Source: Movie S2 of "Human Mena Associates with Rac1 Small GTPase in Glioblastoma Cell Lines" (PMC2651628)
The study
The authors work with human glioblastoma cell lines and ask how human Mena (hMena), a protein of the Ena/VASP family that regulates actin, relates to the small GTPase Rac1 in cell shape and lamellipodia.

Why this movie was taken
It is part of a live colocalization analysis. A U251MG glioblastoma cell was co-transfected with mCherry-hMena and CFP-tagged wild-type Rac1 and imaged by confocal microscopy. The movie does not show the fluorescence itself. It is a calculated map: each pixel is the PDM value, the product of the two channels' differences from their means. Yellow/orange means positive (both channels above, or both below, their means; taken as colocalization); blue means negative (one above, the other below); black is near zero. The colour bar at left runs from +0.69 to -0.69. Single panel. The paper gives one image every 30 s for 15 min; the file has 30 frames. No clock or scale bar is visible in the frames supplied.

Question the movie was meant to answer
Where in the cell do the hMena and Rac1 signals vary together or oppositely, and does this pattern change over time?

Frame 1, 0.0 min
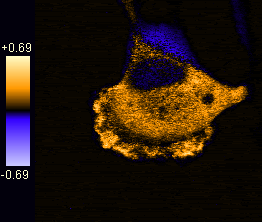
This U251MG glioblastoma cell spreads a broad, curved lamellipodium opposite a thin process that is probably its tail. In migrating cells generally, GTP-bound Rac1 at the membrane activates WAVE and Arp2/3 to build branched actin, while Ena/VASP proteins such as hMena sit at barbed ends, speed elongation and oppose capping. The map asks whether the two proteins enrich together where the edge is built. It reports total wild-type Rac1, not its active form, and co-variation rather than binding.

At the start, both proteins appear concentrated at the leading margin, where strongly positive patches form a discontinuous band, probably protrusions or ruffles. Behind it, a near-zero arc marks thin lamella where at least one signal lies close to its mean. The perinuclear cytoplasm and a side projection are also positive, which thick cytoplasm holding both soluble pools could explain. The oval nucleus is weakly negative. The paper's two-channel movie of this cell, read with mCherry as hMena and CFP as Rac1, shows hMena depleted there and Rac1 above its mean; Rac1 is known to enter nuclei (PMC6718926). Small round gaps are probably vesicles or vacuoles. The strongly negative wedge behind the nucleus is richer in Rac1 than the cell body, and its outer part holds almost no hMena. A separate negative strand beyond the side projection has the same composition, so both could belong to neighbours expressing mainly Rac1. The faint negative outer rim holds dim Rac1 with little hMena, perhaps flat membrane ahead of the ruffles.

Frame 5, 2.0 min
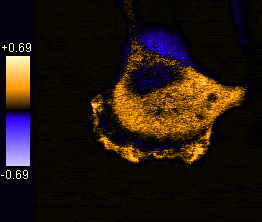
The leading edge keeps remodelling, and the zone where hMena and Rac1 are jointly enriched narrows toward the margin. The broad patches at the start thin into a rim, most clearly along the flank away from the side projection. At the front, the positive band breaks at 0.5 min and is rejoined by 1.0 min; by 2.0 min two bright lobes project slightly beyond their surroundings. Turnover within 30 s fits ruffles folding and flattening, with local cycles of actin assembly, though membrane thickness could raise both signals together.

Behind the rim, the lamella widens and shifts from near zero to weakly negative. In the two-channel movie both proteins dim along the flank lamella, hMena by about 40% and Rac1 by about a quarter. hMena thus drops below its mean while Rac1 stays above it. Thinning of the sheet probably lowers both, with some extra loss of hMena.

The nucleus edges forward, and the negative wedge behind it pulls in. The wedge could therefore be this cell's own retracting rear, but its near lack of hMena still suits a neighbour drawn along with the body.

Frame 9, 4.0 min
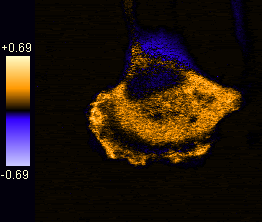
The cell shifts its protrusive activity toward the flank away from the side projection, while the outline and the body both move forward. On that flank the broken, thin rim rejoins by 3.5 min, then broadens and pushes outward. The lamella behind it turns from weakly negative to near zero or positive; in the two-channel movie hMena recovers by about half there and Rac1 by about a fifth. Renewed recruitment to a growing ruffle could do this, as could thicker cytoplasm flowing in.

At the front, the two lobes intensify and separate by 3.0 min, then the lobe nearer the side projection thins into a band. By 4.0 min a faint negative fringe lies outside it, a dim sheet that carries Rac1 but little hMena, perhaps flat membrane left in front after the ruffle folded back.

The strongly positive front rim barely advances, but the full outline, including this fringe, gains about as much as the nucleus does, roughly 2-3% of the cell's length. Perinuclear cytoplasm follows, narrowing the lamella that had widened earlier. The side projection shortens and blunts, and the rear wedge draws in, consistent with contraction (probably actomyosin) pulling the body forward.

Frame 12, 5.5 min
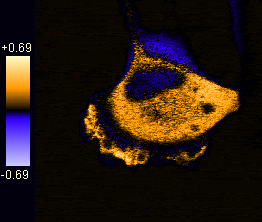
The flank's broad ruffle collapses back to a narrow rim, so the recovery I described there was transient. hMena and Rac1 remain jointly high across the flank at 4.5 min; by 5.0 min the positive zone thins while its rim moves outward, and by 5.5 min the lamella behind is weakly negative and separates rim from cell body. In the two-channel movie hMena in this lamella falls by about a quarter from 4.5 min while Rac1 hardly changes. Flattening alone would dim both, so hMena probably leaves the flattening ruffle faster than Rac1.

At the front, the lobe nearer the side projection peaks at 4.5 min, then fades to a thin arc, while the opposite lobe strengthens and ends in a small loop with a near-zero centre, perhaps a folded or circular ruffle. Protrusive activity thus shifts locally within a minute.

Near the side projection, irregular gaps give way to one rounder gap, possibly vacuoles fusing. Nucleus and cytoplasm also diverge more strongly, so a focus shift may exaggerate the lamellar change. Nucleus and rear barely advance.

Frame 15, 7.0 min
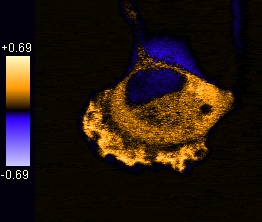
The cell starts another round of ruffling, this time along almost the whole leading edge. The collapse bottoms out at 6.0 min, when hMena and Rac1 are jointly high only in a broken flank rim, one front lobe and scraps near the side projection. By 6.5 min these regions thicken, and by 7.0 min strongly positive patches spread back across the lamella, nearly rejoining the cell body. In the two-channel movie hMena at the central front nearly doubles while Rac1 rises by about a seventh, so returning hMena drives most of the switch to joint enrichment. The outline also advances, by about 2% of the cell's length in 1.5 min and with a small point near the side projection, so net protrusion accompanies the folding or thickening of existing lamella.

Meanwhile the perinuclear cytoplasm becomes less positive. hMena may be redistributing to the margin, but a focal shift could contribute.

The side projection shortens and the rear wedge draws in slightly, consistent with continued contraction. The smaller gaps fade without the round one growing, which weakens my vacuole-fusion suggestion.

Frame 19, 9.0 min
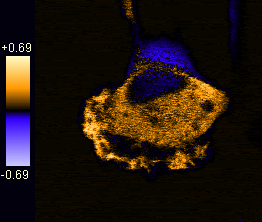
The cell completes another ruffling cycle: the joint hMena-Rac1 enrichment peaks, then collapses across the front. At 7.5 min the positive zones merge with the cell body; a gap opens at the front by 8.0 min and widens by 9.0 min into a near-zero to weakly negative lamella behind a thin, patchy rim. The earlier collapse bottomed near 6.0 min, so two collapses about 3 min apart hint at a rhythm, though two are too few to establish one.

The front advances slightly as it thins, with a small, weakly negative tip beyond the rim. In the two-channel movie both proteins dim at the central front, hMena by half and Rac1 by over a third, which fits a thick ruffle flattening into a thin sheet. The flank stays largely positive and gains a patch toward the rear, so a global shift in focus or channel means cannot alone explain the front's collapse.

The side projection shortens further, but the rear wedge barely moves. The tail changes more: its neck near the body turns from speckled positive to weakly negative as hMena halves there, while the segment farther out brightens. Cytoplasm may be draining from a thinning neck. The nucleus's weakly negative area shrinks, possibly from a focal change.

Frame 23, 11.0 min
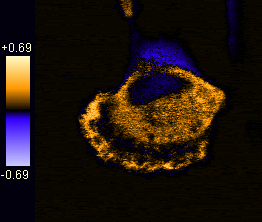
The cell now confines joint hMena-Rac1 enrichment to an almost unbroken leading rim, with a thin lamella separating it from the body. The front rebuilds first: its central rim thickens by 9.5 min, while the lobe near the side projection fades, then re-forms as a band by 10.0 min. The flank lags. It throws up small looped ruffles at 10.0 min, its lamella turns near zero to weakly negative by 10.5 min, and a strong patch forms at its rearward margin by 11.0 min. Local actin assembly along the edge probably drives this, with the sheet behind flattening or losing hMena.

The outline barely advances, so this is mostly remodelling. The lamella does not refill as it did after the 6.0 min collapse, which weakens my suggested 3-min rhythm.

The round gap fades after 9.5 min, perhaps a vacuole collapsing or leaving focus. The last positive specks clear from the tail's neck and base, leaving the outer segment isolated with a sharp end by 11.0 min. The positive cytoplasm behind the nucleus sharpens, and the side projection shortens slightly, consistent with continued contraction.

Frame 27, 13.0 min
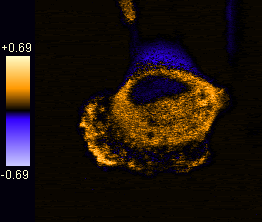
The leading edge loses its even rim and goes back to patchy ruffling, with neighbouring sectors out of step. By 11.5 min joint hMena-Rac1 enrichment broadens along the flank and bridges to the cell body near its rear, while the front beside the side projection drops to near zero or weakly negative; that sector regains a thin band by 12.0 min as the flank opens up again. At 12.5 min a looped ruffle surrounds a near-zero centre where flank meets front, and by 13.0 min it gives way to a bright outer strip while the central front breaks into scraps. This asynchrony argues for local actin cycles (probably local Rac signalling, though activity is not measured) over a cell-wide rhythm or focus shift.

The outline gains little. The side projection, until now shortening, puts out a small, fainter tip from 12.0 min, perhaps a new thin protrusion. The positive segment in the rear process shifts slightly toward the body, consistent with tail retraction or cytoplasm moving inside it.

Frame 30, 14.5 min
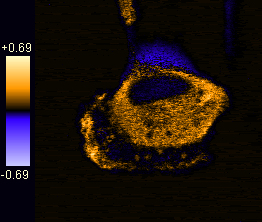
The cell ends the movie still ruffling in local bursts, with its leading outline almost unchanged. At 13.5 min hMena and Rac1 become jointly high in a thick patch along the flank while the central front fades. By 14.0 min that patch has broken into scraps, and a bright ruffle appears at the central front as the sector near the side projection briefly broadens toward the body. By 14.5 min these front signals thin to a broken rim, and the flank rim re-forms. This alternation supports local, probably Rac-driven, actin cycles, though neither Rac activity nor actin is measured. The lamella behind is near zero to weakly negative, dotted with small positive spots that could be ruffle remnants or vesicles.

The side projection's faint tip fills in and becomes rounded, so cytoplasm probably flowed into it. Positive specks spread toward the tail base, and the tail's positive segment shifts slightly bodyward, fitting continued rear retraction. Over the movie, joint enrichment recurs at the margin but is patchy and short-lived.

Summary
This glioblastoma cell maintains a broad ruffling lamellipodium while its body and rear follow. In migrating cells generally, active Rac1 drives branched actin assembly through WAVE and Arp2/3, and Ena/VASP proteins speed filament elongation. Here, joint hMena-Rac1 enrichment recurs at the leading margin but is patchy and turns over within 30 s to a few minutes. It narrows to a rim by 2.0 min, collapses around 6.0 min, spreads back across the lamella at 7.0-7.5 min, and collapses at the front by 9.0 min. It forms an almost unbroken rim at 11.0 min, then returns to out-of-step patches until 14.5 min.

Net advance is modest, about a tenth of the cell's length: some 70% comes by 7.0 min, fastest at 2.0-4.0 and 5.5-7.0 min, and the rest slows gradually. The nucleus's front border moves forward until about 7 min and then nearly stops, while its rear border keeps moving. The rear wedge draws in, and the side projection shortens until about 11 min, then extends slightly. Actomyosin contraction probably pulls the body and rear forward. Neither actin, myosin nor Rac activity was measured.

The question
The movie answers this partly. hMena and Rac1 vary together at the leading rim and ruffles, and in the cytoplasm around the nucleus (0.0, 7.0, 11.0 min). They vary oppositely in the nucleus and, most strongly, in the rear wedge throughout. The lamella changes most: near zero at 0.0, largely positive at 7.0, weakly negative at 11.0 and 14.5 min. The marginal pattern therefore changes, while the body pattern largely persists.

The map alone cannot say which protein is high in negative regions. The paper's two-channel movie of the same cell can, if mCherry is read as hMena and CFP as Rac1. Rac1 is the high one and hMena the low one in nucleus, wedge and negative lamella. In the lamella both signals rise and fall together, but hMena swings more and crosses its mean while Rac1 stays above; negative there therefore does not mean that Rac1 rises as hMena falls. Neither movie shows binding or Rac activation. Thick cytoplasm or folded membrane could raise both signals, and the sign depends on each channel's mean. It shows one cell.

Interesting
1. Neighbouring edge sectors ruffle out of step, as when flank and front alternate at 11.5-14.0 min, and hMena swings more than Rac1, as in the flank collapse at 4.5-5.5 min when Rac1 hardly changes. Local Rac-actin feedback with faster hMena exchange could explain this; I am fairly confident of the pattern, much less of the cause. Kymographs of both channels, with a Rac activity sensor and a membrane marker to correct for thickness, would test whether recruitment precedes protrusion.

2. The strongly negative rear wedge keeps a sharp border with the perinuclear cytoplasm and moves with the body. It is richer in Rac1 than the body, and its outer part is as poor in hMena as a separate Rac1-bearing strand nearby. An adjoining or overlapping cell expressing mainly Rac1 fits this, but exclusion of hMena from this cell's own rear remains possible; my confidence is low. Z-stacks and a membrane dye would decide.

3. The tail's neck loses hMena between about 7 and 11 min while the segment beyond it brightens; that segment then extends bodyward until 14.5 min. Cytoplasm may be pooling and moving within a retracting tail, or focus may vary; my confidence is low to moderate. Tracking an inert cytosolic marker, with and without myosin inhibition, would test this.

